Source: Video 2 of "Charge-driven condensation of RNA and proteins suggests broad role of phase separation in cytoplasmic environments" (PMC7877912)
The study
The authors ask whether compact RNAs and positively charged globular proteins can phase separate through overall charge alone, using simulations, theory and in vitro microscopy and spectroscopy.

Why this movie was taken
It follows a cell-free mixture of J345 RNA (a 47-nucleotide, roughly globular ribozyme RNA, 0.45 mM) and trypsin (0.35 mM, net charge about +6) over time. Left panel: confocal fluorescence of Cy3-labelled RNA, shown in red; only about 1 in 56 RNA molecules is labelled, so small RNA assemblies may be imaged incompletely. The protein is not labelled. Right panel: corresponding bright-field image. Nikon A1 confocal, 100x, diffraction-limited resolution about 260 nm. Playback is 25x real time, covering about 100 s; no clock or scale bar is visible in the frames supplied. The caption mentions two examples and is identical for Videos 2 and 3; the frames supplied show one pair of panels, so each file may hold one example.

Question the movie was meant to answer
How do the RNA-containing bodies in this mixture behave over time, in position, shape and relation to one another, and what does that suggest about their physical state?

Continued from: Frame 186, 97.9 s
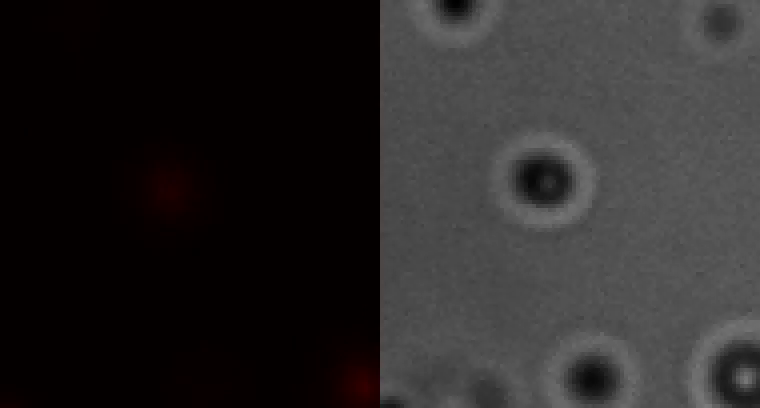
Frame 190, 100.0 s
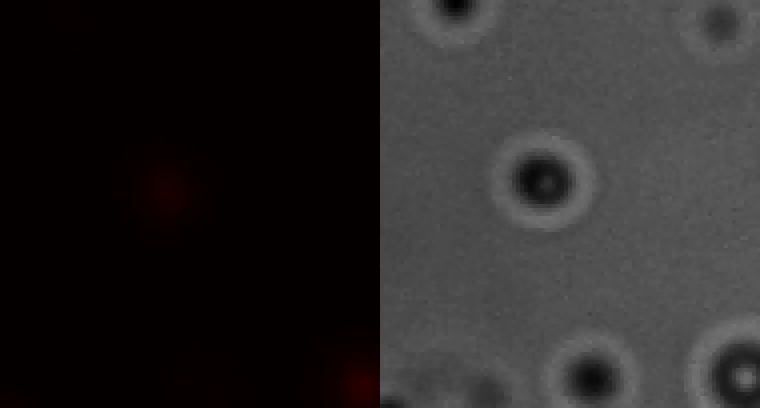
The merged RNA-trypsin body changes little over these two seconds. It keeps its nearly round bright-field outline and single, slightly off-centre highlight, without separating again or moving from its place. A viscous droplet close to its minimum surface area should look like this. Its outline is still about 15% longer than wide, so relaxation is probably unfinished, and two seconds is short beside the roughly 70 s of joining and rounding. The off-centre highlight could be part of that or an optical effect of tilt or depth.

The recently settled RNA-rich body and the other anchored bodies also hold their positions and round profiles, consistent with attachment to the glass. The remaining weak Cy3 in the merged body and the edge body changes little, so there is no evidence of RNA loss.

Slow fusion also reconciles lobed clusters with a liquid state: bodies may meet and adhere faster than they coalesce. The cluster that settled at the field edge now ends as one smooth, rounded cap after starting as distinct lobes, which supports this, although its far side is cut off. The cluster that tumbled past and left was never seen to relax, so some bodies may still be more solid-like.

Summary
J345 RNA and trypsin, neither a long flexible chain, form RNA-rich bodies, probably through charge attraction and counterion release. Assembly precedes the movie: at 0 s dense bodies already sit in nearly dark solution. Mobile bodies drift and tumble past a central pair probably held by the glass. The neighbour's Cy3 rises from 0 to 17.5 s, most likely as its depth relative to the confocal plane changes, confirming that both partners contain RNA. A Cy3 neck grows between 19 and 28.6 s. The neighbour then closes in at a nearly steady pace, without a pause; the two dark profiles join from about 60 s, the waist fills by 83.6-85.2 s, and by 97.9 s the pair looks like one nearly round body, little changed at 100.0 s. A lobed cluster that settles at the field edge at 39.7 s also loses its notches, becoming a short oval by about 62 s and a smooth cap later. Surface tension opposed by high viscosity explains both best. Late Cy3 dimming probably reflects focus drift and bleaching, since unconnected bodies dim together, so it does not show RNA loss.

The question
The movie points to viscous liquid. Two RNA-containing bodies touch, draw together, lose their waist and round up over about 70 s (28.6, 68.3, 85.2 and 97.9 s), which rigid aggregates should not do. The merged profile is about 17% wider than the main body alone, as expected if the partners' volumes add, so overlap in depth is unlikely. The final stages rest mainly on bright-field because Cy3 has nearly vanished. The companion movie of the same mixture (Video 3) supports the reading: two RNA-rich bodies meet at about 11 s and become nearly round by 100 s, with Cy3 visible throughout. The edge cluster relaxes too, but its far side is out of view, and another cluster (64-70 s) leaves unrelaxed, so some bodies could be more solid-like. Fusion shows a liquid-like state, not that charge alone is responsible.

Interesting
1. Fusion is slow: joining and rounding take about 70 s, whereas four other condensates fused in about 0.03-1.8 s at 3 µm radius (PMC8514506). Sizes here are uncalibrated, but that study found fusion time proportional to radius. RNA base pairing between molecules could add viscosity to the charge contacts. The slowness is fairly certain, the cause a guess. Measure fusion time against body size at several salt concentrations and temperatures, use FRAP, and compare RNAs with less pairing.

2. The neighbour moves while the main body barely shifts. Attachment to the glass may pin one partner and slow or distort coalescence. Moderately sure. Repeat on passivated glass with fast z-stacks, or fuse bodies in optical traps.

3. Mobile bodies pass close to the pair without joining (72.0, 80.4-82.0 s). RNA charge exceeds trypsin charge about tenfold, so negatively charged surfaces could repel one another; surface properties are known to affect coacervate stability against coalescence (PMC11053090). Low confidence, since different depths explain it as well. Measure zeta potential and the fraction of encounters that stick, in three dimensions, across RNA:trypsin ratios. Labelled trypsin would show whether composition varies between bodies.

